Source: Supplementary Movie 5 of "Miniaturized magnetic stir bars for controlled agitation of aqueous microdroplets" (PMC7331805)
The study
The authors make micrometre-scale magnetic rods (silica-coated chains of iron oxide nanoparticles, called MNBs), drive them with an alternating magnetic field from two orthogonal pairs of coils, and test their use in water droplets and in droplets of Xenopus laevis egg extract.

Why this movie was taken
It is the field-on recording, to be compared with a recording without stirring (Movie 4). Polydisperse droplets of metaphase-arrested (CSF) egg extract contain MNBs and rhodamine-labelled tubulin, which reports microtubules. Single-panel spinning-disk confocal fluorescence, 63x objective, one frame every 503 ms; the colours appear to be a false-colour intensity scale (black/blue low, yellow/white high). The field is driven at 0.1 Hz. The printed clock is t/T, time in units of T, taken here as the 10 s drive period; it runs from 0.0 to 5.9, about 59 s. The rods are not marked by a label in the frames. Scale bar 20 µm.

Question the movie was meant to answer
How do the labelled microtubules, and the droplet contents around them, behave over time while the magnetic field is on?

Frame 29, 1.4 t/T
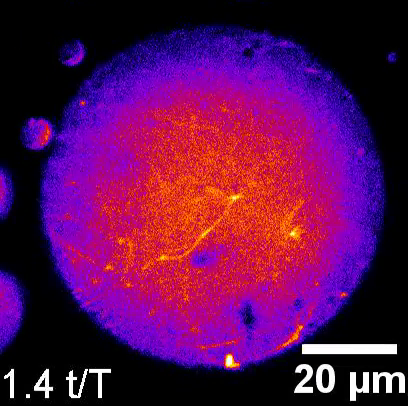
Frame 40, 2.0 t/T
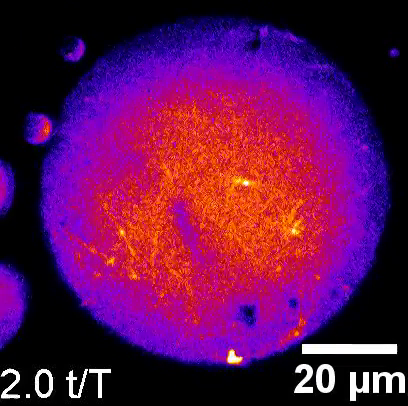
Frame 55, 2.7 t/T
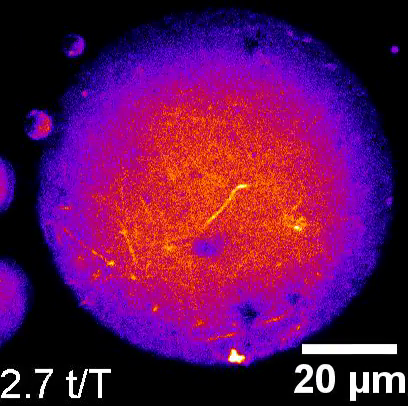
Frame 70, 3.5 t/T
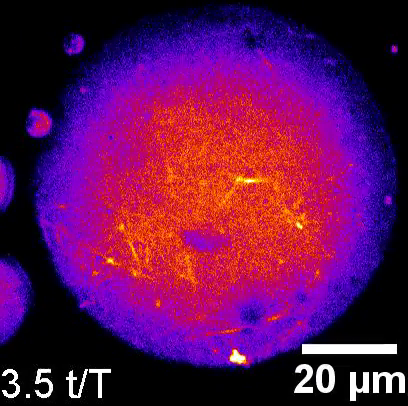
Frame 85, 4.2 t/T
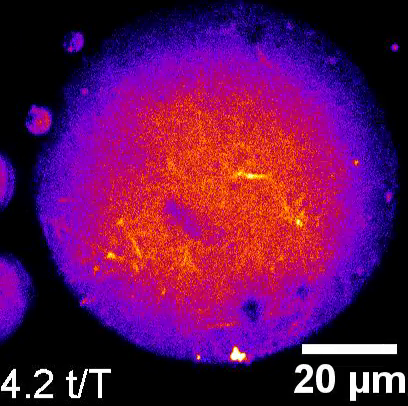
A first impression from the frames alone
The central bundle makes a one-way change between about 1.4 and 2.1 t/T, within otherwise reversible rocking. Seen: at 0.3 and 1.4-1.7 t/T the bundle forms a line of 20-25 µm reaching the flank of the tubulin-poor body, and little extends beyond its bend. From about 1.9-2.0 a bright segment of about 5-7 µm runs from the bend away from that line. It persists in every later sampled frame, at all drive phases. The line to the body never regains its length (about 12 µm at 2.7, 6-7 µm later). Established: growth near 0.35 µm/s would add only about 2 µm in the 6 s between 1.4 and 2.0. Inference: a link to the rod may have slipped or broken, or the junction may have rotated permanently, so the network yields as well as rocking elastically. The droplet outline was still widening until about 2.2, so a focus change could produce the same one-way step.

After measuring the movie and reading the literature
Focus drift probably mimics a breaking microtubule link
In one droplet, a microtubule bundle rocked by a magnetic rod seems to change for good, but the optical slice was moving through the droplet at the same time and probably showed a different stretch of a tilted bundle, so a break or yielding is not shown.

A magnetic rod, seen as a dark body, rocks a bright microtubule bundle in a droplet of frog egg extract. The first reader saw the bundle change for good between 1.4 and 2.1 t/T and suggested a slipped or broken link, while naming focus change as a rival. No z-stack or refocus exists, so the cause cannot be settled; this is one bundle in one droplet.

The lasting change is real in the pixels. An arm right of the bend, absent at first, is present in all four cycles after frame 40, well above a control strip. It is not a clean single step. The frames compared are at different drive phases, so much of their contrast is ordinary rocking. Matched in phase, the visible piece of bundle slides rightward over three cycles and then stops, and a stub is already there in frames 20-27.

The optical section was changing meanwhile. The large droplet's outline widens while a small neighbour narrows, and both trends reverse in Movie 4, evidently the same droplet with the field off. Simple spreading or magnification would not do this. Window position at mid-cycle follows a section height from a two-sphere model better than a step or linear time (R2 0.98, 0.87, 0.77). Two of three other structure groups settle when the drift settles. In Movie 4 a segment near the body fades one way without any drive while the piece further left first brightens.

Several measurements weaken this. The height model fits both movies together but fails to predict one from the other, so its absolute heights are not reliable; height barely beats a plain saturating time course (0.976 against 0.945); the detrended correlation in Movie 4 is weak (0.27) and that movie dims about 9%. Right-arm brightness at mid-cycle does not favour height, and the third structure group does not settle.

Nor is rupture wholly excluded. A left arm reappears at mid-cycle in the later cycles, against full detachment. But bend motion relative to body motion drops from 0.64-0.67 in cycles 1-2 to 0.26-0.45 in cycles 3-5, with growing lag. That is later than the proposed event, and a changed section could produce it.

The paper reports microtubule shaking as a correlation function (Fig. 4c); I found no mention of this event or of drift. Six searches found nothing closer. I judge the finding probably (0.75) an imaging artefact riding on the reported rocking.

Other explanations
1. Link to the rod slips, breaks or weakens (about 0.15, alone or alongside drift). For: the long line does not recover; bend excursion relative to body excursion is 0.67 and 0.64 in cycles 1-2 but 0.26, 0.45, 0.44 in cycles 3-5, and lag grows from -2 and -4 to -16, -8, -25 degrees (second tracker). Against: this fall comes after about 2.9 t/T, not at 1.4-2.1, where the ratio is unchanged; bend still moves with the body and a left arm reappears at mid-cycle in 3 of 3 later cycles, so full detachment is unlikely. Which part of a tilting rod and bundle is sectioned also alters both excursions, so the ratio is not clean evidence either way.

2. Gradual yielding or permanent rotation of the network (about 0.1, overlapping with 1). For: body excursion falls from 10.1 to 5.7 px in cycles 2-5. Against: sectioning a tilting rod higher could do the same; timing follows section change.

3. Polymerisation of a new arm (about 0.03). Against: arm strength still cycles with phase in cycle 2; the left part disappears as the right appears. Not tested directly.

4. Bleaching, compression or splices (<0.02). Centre brightness in Movie 5 is flat or slightly rising; no jump in frames 29-44.

5. Real spreading of the droplet (about 0.05). Against: the small droplet shrinks meanwhile and signs reverse in Movie 4. Whether stage, objective or droplets moved is unknown.

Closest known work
Nearest opened: PMC7331805 (source): same movie; reports rod-driven shaking of microtubules as a correlation function; no bundle-level one-way change found.
PMC4728338 (opened at passages): magnetic wires in living cells; back-and-forth rotation separates viscoelastic liquid from elastic gel; out-of-plane motion is inferred from apparent length. Same drive and projection issue; no microtubule bundle.
PMC7759381 (opened at passages): in Xenopus extract, microtubules, organelles and F-actin move together as a deformable gel; mechanical coupling is the same idea, no magnetic rod and no break.
PMC5943362 (not opened, search opening only): keeping specimens in focus.
Left as new: nothing biological; only the caution that this movie pair drifts in section.
Six searches found no report of a rod-bundle link breaking in extract; a limited search.

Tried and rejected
First ridge script failed (unsupported argument), rewritten as a check. Brightest-pixel bend tracking jumps along the arm and was replaced by a fixed-column tracker, which is unreliable in cycle 0, where the bend leaves the section at mid-cycle (frames 8-15). Prediction of one movie's droplet radii from the other failed, so the 16-18 degree tilt in my first draft is withdrawn. Also withdrawn: 'little change in phase lag'. The right-hand cluster did not behave as an independent drift marker. Clipped or merged droplets were not used.

